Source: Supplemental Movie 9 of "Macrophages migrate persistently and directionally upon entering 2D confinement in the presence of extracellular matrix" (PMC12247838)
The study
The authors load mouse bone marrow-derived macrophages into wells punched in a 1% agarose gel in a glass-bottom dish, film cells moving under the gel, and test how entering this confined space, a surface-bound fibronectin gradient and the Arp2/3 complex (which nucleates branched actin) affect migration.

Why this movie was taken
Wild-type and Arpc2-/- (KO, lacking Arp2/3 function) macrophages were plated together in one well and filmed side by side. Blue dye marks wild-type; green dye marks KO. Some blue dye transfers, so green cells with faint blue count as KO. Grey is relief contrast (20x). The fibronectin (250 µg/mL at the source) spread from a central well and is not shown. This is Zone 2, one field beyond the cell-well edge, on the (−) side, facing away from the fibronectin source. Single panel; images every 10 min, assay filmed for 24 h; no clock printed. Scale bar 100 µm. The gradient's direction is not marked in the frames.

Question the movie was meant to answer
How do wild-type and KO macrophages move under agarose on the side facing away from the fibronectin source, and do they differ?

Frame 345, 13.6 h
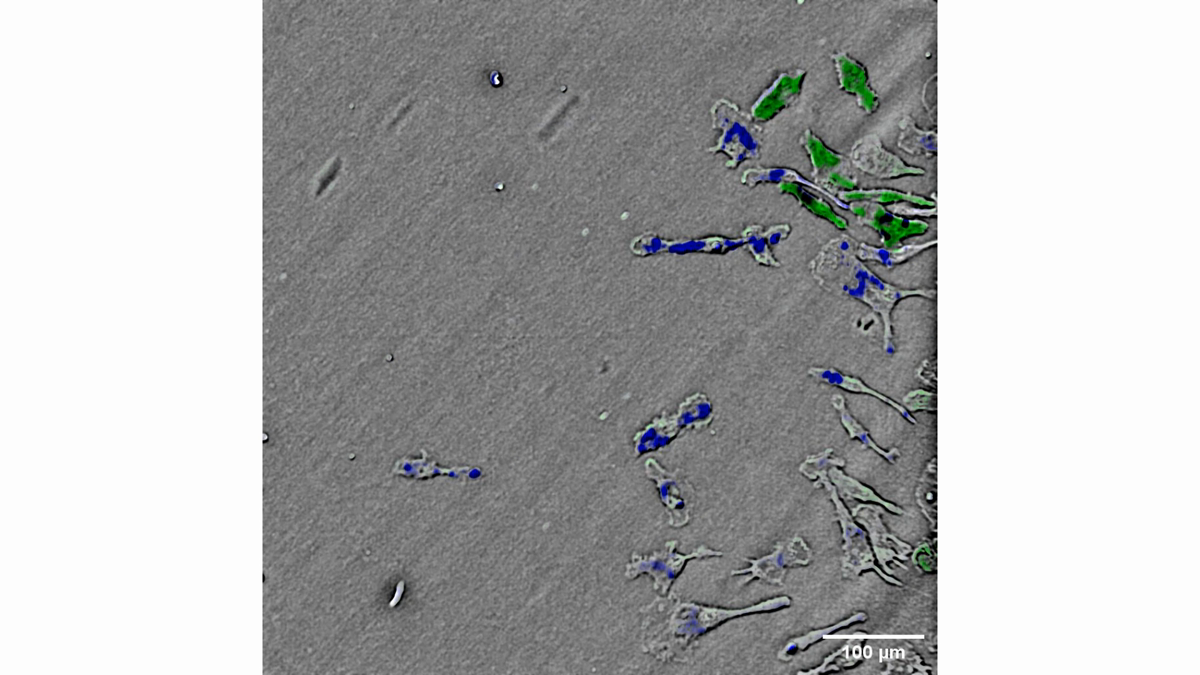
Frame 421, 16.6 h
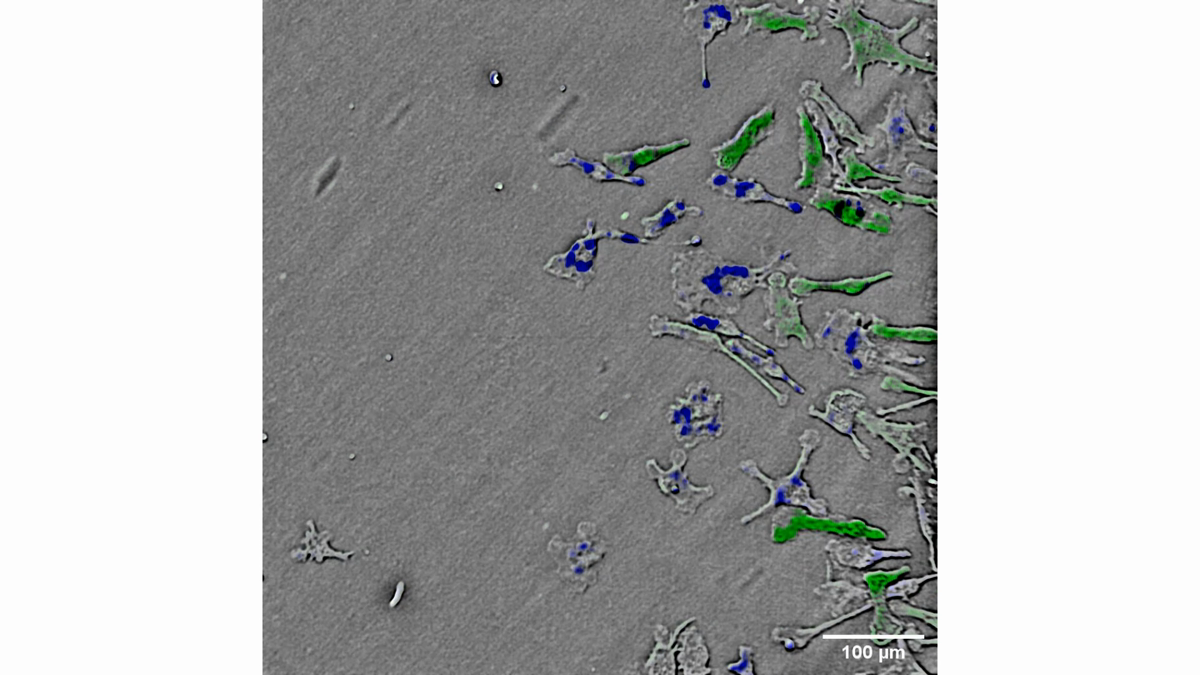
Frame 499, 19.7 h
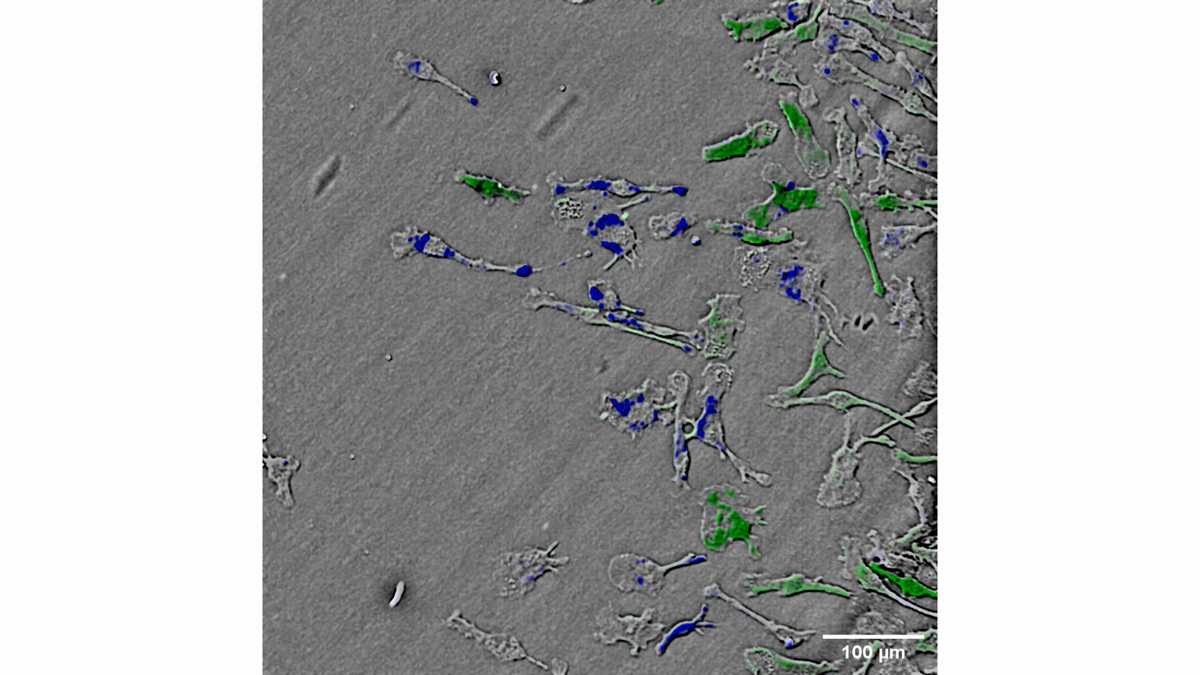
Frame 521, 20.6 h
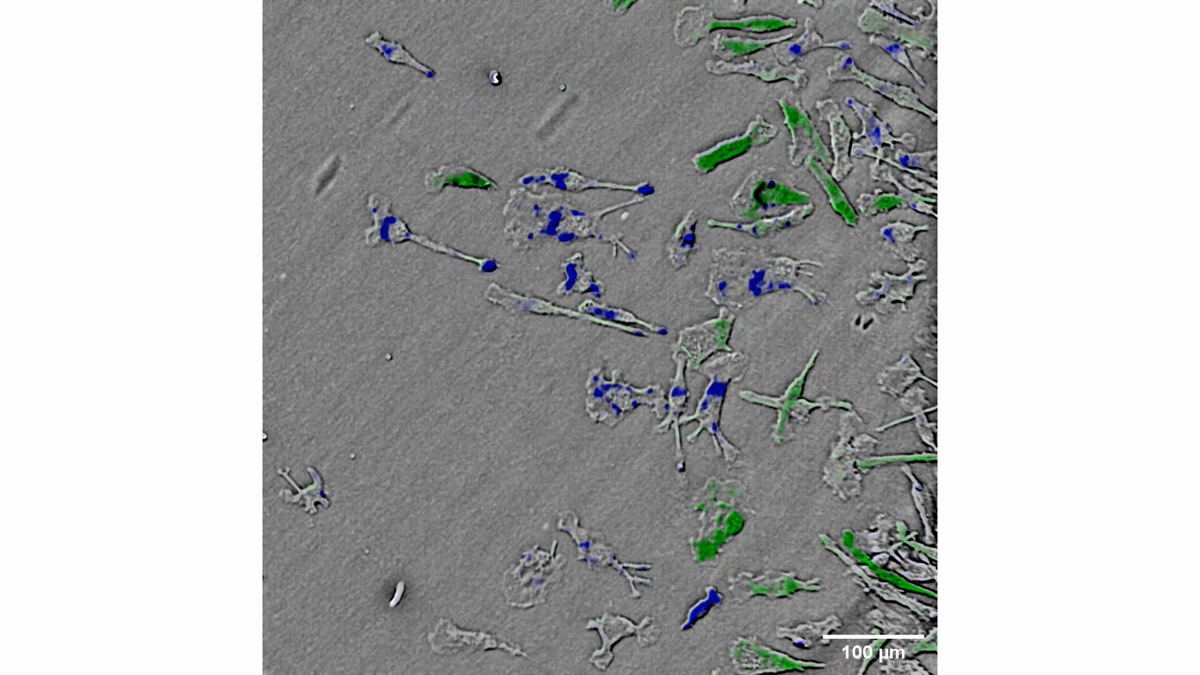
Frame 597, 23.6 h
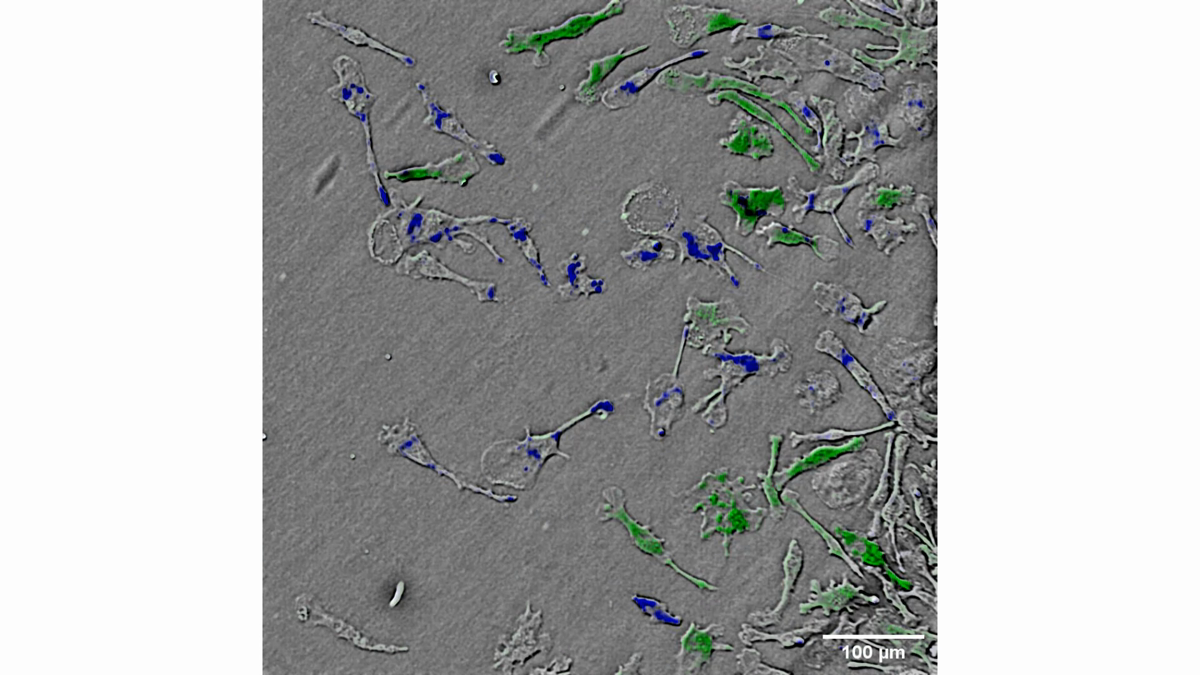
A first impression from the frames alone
A wild-type leader leaves a thread, beads and a dye-positive body that disappears when another wild-type cell reaches it. Seen: the tail tip ends at a fixed site at 15.8 h. By 16.4-17.1 h the cell has moved on, joined to that site by a thin thread that looks beaded at 17.1 h. A round body with wild-type dye stays there, apparently unmoved, through 19.7 h, and no body was there before the tail arrived. By 19.9 h a second labelled wild-type cell sits on the site. No separate body is seen once that cell has moved away by 21.9 h. Known: migrating cells leave retraction fibres and migrasomes, and macrophages engulf fragments. Inference: a non-releasing tail tip is shed as a cell fragment or large migrasome-like body and then taken up by a neighbour. It looks several µm across, large for a typical migrasome. The notes mention a thread but not this body or its loss. It could pass material or a trail signal between cells and also lower the leader's dye content.

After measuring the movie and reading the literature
Macrophage carries, drops debris; another collects it
In this one event, the round body left behind by a leading macrophage is not a shed piece of that cell but an 11 µm particle lying in the field from the first frame, which the cell picked up, moved about 140 µm and left at its tail, and which a second macrophage then appears to pick up.

This is one event. Relief contrast cannot show whether the particle was inside the cell, its identity is unknown, and raw dye intensity is unavailable; none of these can be tested here.

The first reader saw a round, dye-positive body left behind by a wild-type leader and read it as a shed tail fragment later eaten by a neighbour. The body is real, but it is very probably not a piece of the cell.

It sits at one spot from 15.0 to 20.0 h. That spot was empty before the leader came. However, a bright particle about 11 µm across lies some 140 µm away from the first frame, moving only with slow field drift. The leader covers it at 10.8 h. A matching round object is then visible within the cell outline or tail in about 24 of 28 panels; it is hidden in two and ambiguous in two. It lags into the tail and emerges beside it at 15.0 h while the tip is still farther back. Its diameter is 10.9-11.7 px before (5 samples) and 10.7-11.3 px after (5 samples), although its contrast is lower afterwards. The first reader's own refutation test, that the body existed beforehand, is met.

The tail slides past and stays tied to the particle by a thread that looks beaded at about 17 h and breaks; these threads and beads are probably genuine cell remnants. At 20.1 h a second wild-type cell covers the particle. A dark-edged disc of similar size, judged by eye, then moves with that cell to the end, so uptake is likely but loss is not excluded.

Dye gain is suggestive. No blue pixels pass threshold in 8 of 8 samples shortly before pick-up, and 7-22 do in 26 of 26 after. Against it, early speckle reaches similar values, a fixed control particle reads 2 and 5 px late, and two movie-8 particles are blue without known carriage.

In movie 8, one of two followed particles was carried off by a wild-type cell. The other was covered by a KO cell, then contacted by wild-type cells, and stayed. The full sequence was not repeated, and no genotype claim follows.

The paper notes low-level blue dye secretion and uptake, but the passages read describe no carried particles. Figure 3E shows this field with the particle unmarked. Release and re-uptake between macrophages is known as Dragotcytosis for live Cryptococcus; a review reports that ERK5 modulation did not induce expulsion of inert beads. What is left is a modest single case. A test would use labelled beads of about 10 µm, a membrane marker and confocal sections.

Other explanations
1. Shed tail fragment or giant migrasome (first reader). For: dye, thread, beads. Against: object pre-exists, same diameter, tracked through the cell. About 3%. The thread and its small beads are probably real cell remnants.
2. The first particle was kept or digested and an unrelated body dropped. For: hidden at 285-289, ambiguous at 357 and 369, lower contrast after release. Against: same size, matching object at most steps. About 4%.
3. Extracellular particle pushed or dragged under the gel. For: tight confinement; no depth data; a movie-8 particle was covered by cells yet stayed put. Against: it sits within the outline in a vacuole-like ring at 317-341. About 25-30%, as the alternative route for the same particle.
4. A small live cell. Against: motionless before pick-up apart from drift, and again 15-20 h. Under 1%.
5. Body destroyed or merged into the second cell's dye. For: disc not measured there and overlaps the cell's own blue. Against: a dark-edged disc persists by eye to the end. About 15%.

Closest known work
Nearest opened: PMC9302974, Dragotcytosis, macrophage-to-macrophage transfer by sequential exocytosis and phagocytosis. Same: release then uptake by another bone marrow-derived macrophage. Differs: reported only for live Cryptococcus between adjacent cells; here an unidentified particle rests about 5 h on the substrate.
PMC6935858 (opened): review of vomocytosis; ERK5 modulation did not induce expulsion of heat-killed yeast or inert beads. Differs: here a static, probably non-living particle is released, if it was internal.
PMC3430864 (abstract only): intact macrophages expel Candida; a microbe, no re-uptake in the abstract.
PMC12247838 (source, opened): low-level blue dye transfer, no mechanism.
Tattoo-pigment release and recapture is a lead from memory; two searches did not return that paper.
Left as new: one filmed sequence of pick-up, carriage, tail release and second pick-up of a debris particle under agarose.

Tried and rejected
Shed fragment or migrasome: rejected by tracing the object back to frame 1. 'Disappears': unlikely, a similar disc is followed in the second cell. A movie-8 tail-tip bright spot moves with its tail until it leaves the crop and was not seen dropped, so not counted. Movie-8 particle near (298,645): already blue before contact, so no use for dye gain, and not carried despite KO and WT contacts. Movie-8 particle near (502,611): passed closely by a WT cell at frames 261-301 without pick-up, carried only from 413; no release seen. No genotype comparison is possible.

